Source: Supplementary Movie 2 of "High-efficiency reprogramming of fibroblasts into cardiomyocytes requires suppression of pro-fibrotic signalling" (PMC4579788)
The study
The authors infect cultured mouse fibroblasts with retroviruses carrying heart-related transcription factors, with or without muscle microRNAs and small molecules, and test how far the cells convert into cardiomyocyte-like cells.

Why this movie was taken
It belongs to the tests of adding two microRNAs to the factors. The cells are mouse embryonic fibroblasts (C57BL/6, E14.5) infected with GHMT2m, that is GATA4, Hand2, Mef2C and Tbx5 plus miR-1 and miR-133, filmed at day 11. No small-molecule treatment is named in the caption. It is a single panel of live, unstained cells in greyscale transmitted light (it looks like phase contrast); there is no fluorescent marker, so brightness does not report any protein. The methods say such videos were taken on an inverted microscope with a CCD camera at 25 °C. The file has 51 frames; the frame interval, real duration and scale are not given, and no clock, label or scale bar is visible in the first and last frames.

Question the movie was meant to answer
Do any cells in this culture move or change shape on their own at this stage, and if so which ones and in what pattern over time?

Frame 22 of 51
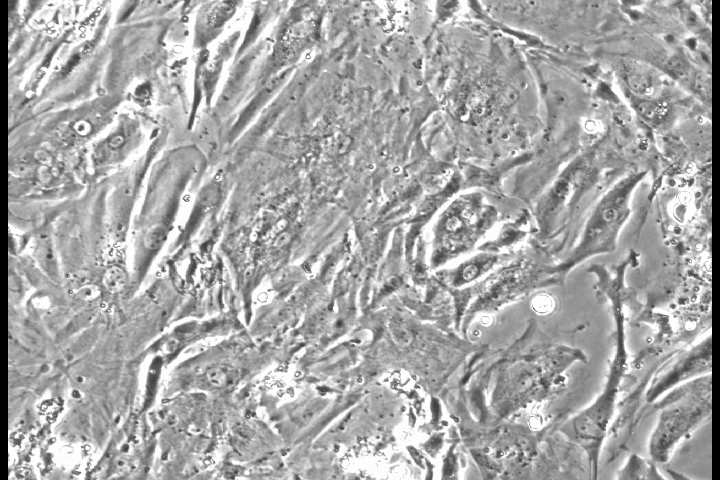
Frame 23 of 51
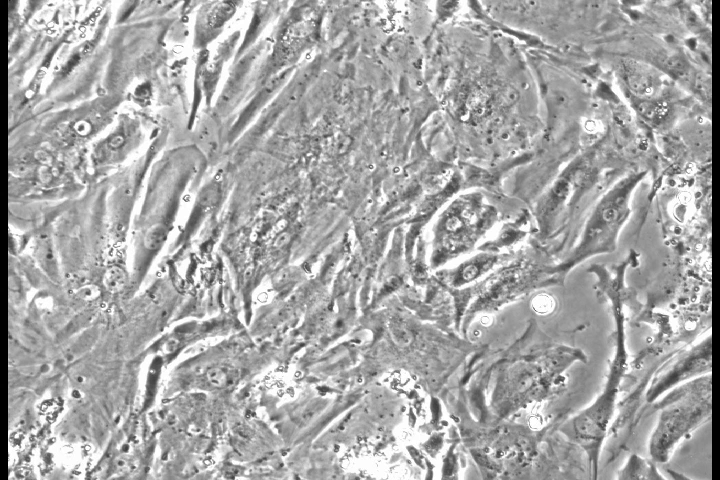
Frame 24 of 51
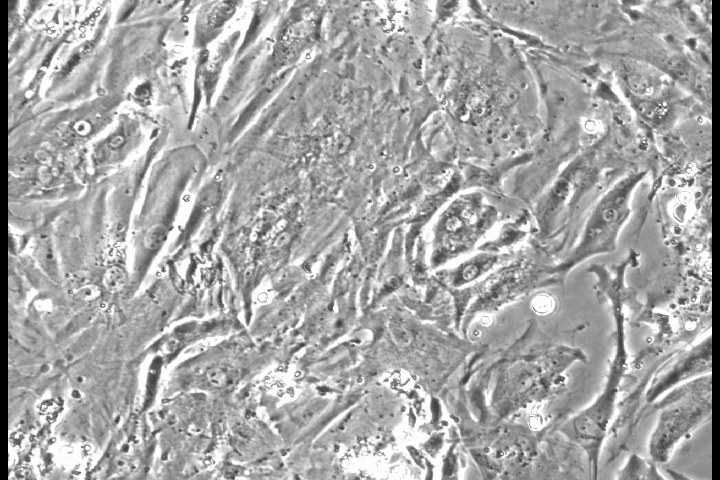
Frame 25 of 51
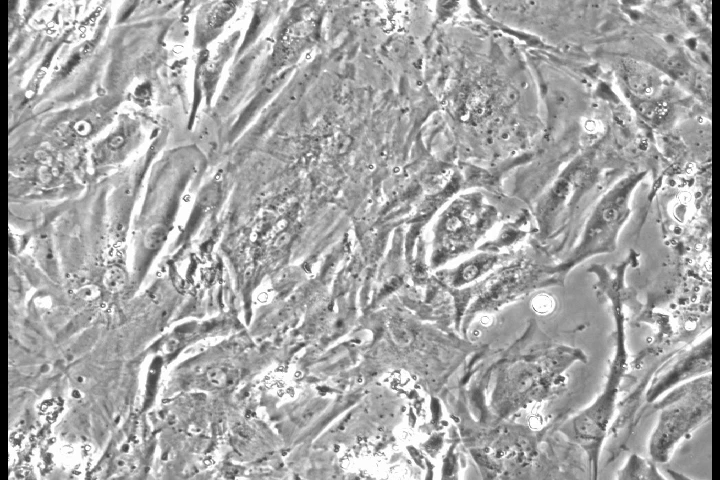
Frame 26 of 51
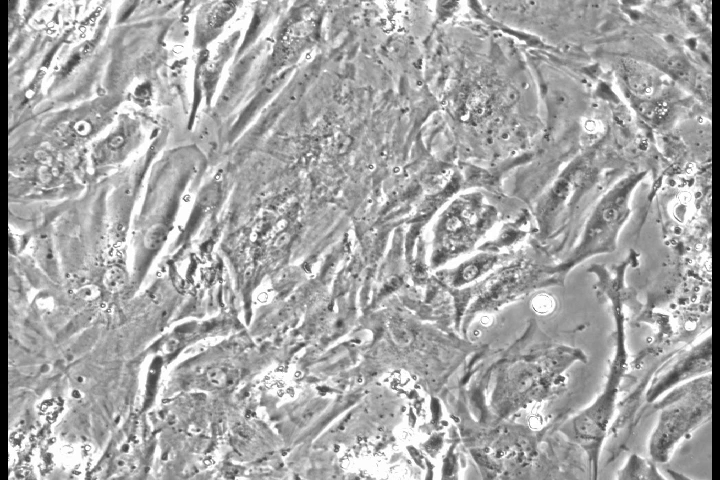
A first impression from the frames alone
The contraction starts from different ends of the same cell in different cycles. The frame-by-frame notes record granules converging first at the tapered end at frames 16-20, in two zones out of step near frame 32, and first at the far end and middle at frame 46, with the tapered end following at frame 48. A mature cardiomyocyte normally fires an action potential that activates its whole length almost together (established knowledge). A changing lead site fits calcium release from several competing sites in a cell whose release is not yet governed by its membrane (inference). Shifts are at most about one twentieth of a nuclear diameter and only about three cycles are usable, so the order of activation is moderately certain.

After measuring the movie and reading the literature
Beating waves change order in one cell area
In one beating area of a culture of mouse fibroblasts being turned into heart-like cells, most likely a single cell but possibly two, each beat is a slow moving band of shortening, and the order in which the parts shorten changes between the four beats filmed.

What could not be tested comes first. The film carries no calcium, voltage or membrane signal, and frame interval and scale are unknown. The proposed cause, competing calcium-release sites in one cell, is untested.

What is seen is one beating area with four events, two of them cut off. Each beat is made of narrow bands of shortening that move along the long axis; 5 of 6 tracked segments have a slope that excludes zero. Shortening reaches 4.3% against less than 1% in three control strips, though a fourth strip with debris was as noisy as the cell is active. Simulated synchronous beats give no slope and simulated waves are recovered.

The order changes. Against the middle, the tapered end leads by 4.0 and 2.5 frames, ties, then trails by 1.6; 3 of 4 events exclude zero, with both signs. Against the far end, 3 of 4 also exclude zero, again with both signs. The detail differs from the first reader's notes: in the second event a small far-end twitch comes before the tapered end. The evidence has limits. Broader zones remove the reversal in the fourth event, and the narrow zones were chosen after seeing the data. The change of order is therefore real but provisional.

Moving bands recur elsewhere: 7 of 9 events in three cells of Movie 3 and 5 of 7 in one cell of Movie 8. None of these four cells reversed direction. Movie 5 gave 0 of 8, in windows too short to rule waves out. In the calcium film the large cell rises mostly within one frame, which goes against slow waves there.

The bands are much slower than electrical conduction at any plausible frame rate (inference), so slow calcium release is the leading explanation. The same-cell claim is weaker. There are two perinuclear areas, a stretched band lies between them, and no band was clearly followed across it; two abutting cells would explain much of the changing order. The upper part alone still carries bands in both directions. Steady phase slip between two zones also fits, but four values cannot establish it.

In the passages and figures opened, the paper counts beating cells (Fig. 2) and shows single traces (Fig. 6), without order within a cell; Supplementary Fig. 5 was not viewed. The nearest opened work shows travelling calcium waves and contraction in injured rat heart cells. What remains new is one unstained example in untreated reprogrammed fibroblasts. Fast calcium and voltage imaging with a membrane stain would decide.

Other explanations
1. Two abutting or fused cells, each with its own slow wave: about 30%. For: two granular perinuclear areas, near (280,238) and (340,145); a mostly stretched band near s=130; no band clearly followed across it. Against: no border visible in the averaged image. This would remove the 'same cell' claim; the upper zone would still move both ways (A, D against C).
2. Waves caused by stress, damage or filming at 25 C: about 12%. Not testable; a check shows such waves in injured cells.
3. Synchronous activation with passive motion of unequal parts: about 6%. Against: the synthetic test and the moving bands.
4. Electrical wave with a shifting pacemaker: about 3%. Against: too slow.
5. Tugging by neighbours: about 2%. Against: the two other strips in this movie moved 0.22-0.23 px without matching bands.
6. Compression, drift or focus: about 2%. Against; for: one debris strip gave equally large values.
Compatible with 1 and with the best explanation: two zones of slightly different period. The lag -4.0, -2.5, +0.3, +1.6 rises steadily, but four values in random order are monotonic 1 time in 12, so this is weak.

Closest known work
Nearest: PMC9842683 (opened in passages). Saponin-treated rat heart myocytes show repeated uni- or bidirectional calcium waves at 117.8 um/s with oscillatory contraction within single cells. Same: slow bands travelling inside heart muscle cells. Differs: injured adult cells in whole heart, calcium measured, fixed propagation patterns. Left as new: moving bands with a changing order in 1 area of untreated, newly reprogrammed mouse fibroblasts, seen only as motion.
PMC3069979 (opened in passages): human iPSC-derived cardiomyocytes show cell-wide calcium transients in 96 of 96 cells. This goes against slow waves being usual in immature heart-like cells.
PMC3935923 (opened in passages): reprogrammed fibroblasts with a calcium reporter; the passage returned describes calcium oscillation as a readout, with no subcellular waves.
PMC6209824 (abstract only): asynchronous calcium release and uneven myofilament activation.
PMC3984432 (abstract only): video analysis of single iPSC-derived cardiomyocyte beating.

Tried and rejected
Broad lower/upper zones: order clear in A and B only, C and D include zero. C lower slope includes zero. B by onset rather than centroid includes zero against the middle. Movie 3: 2 of 9 slopes include zero; Movie 8: 2 of 7; Movie 5: 8 of 8. Three further Movie 3 strips and two strips in this movie showed slow irregular patterns, not beat bands. Movie 1 was unreadable. Movie 7 half-rise times are mostly equal along the large cell. Single-point tracks, frame differencing and principal components were too noisy, or mixed with compression jumps and drift. I drop my earlier wording on synchrony gained later or with A83-01: Movie 8 also had A83-01 and shows bands. Searches found no report of subcellular waves in directly reprogrammed cells, but cover titles and abstracts only.

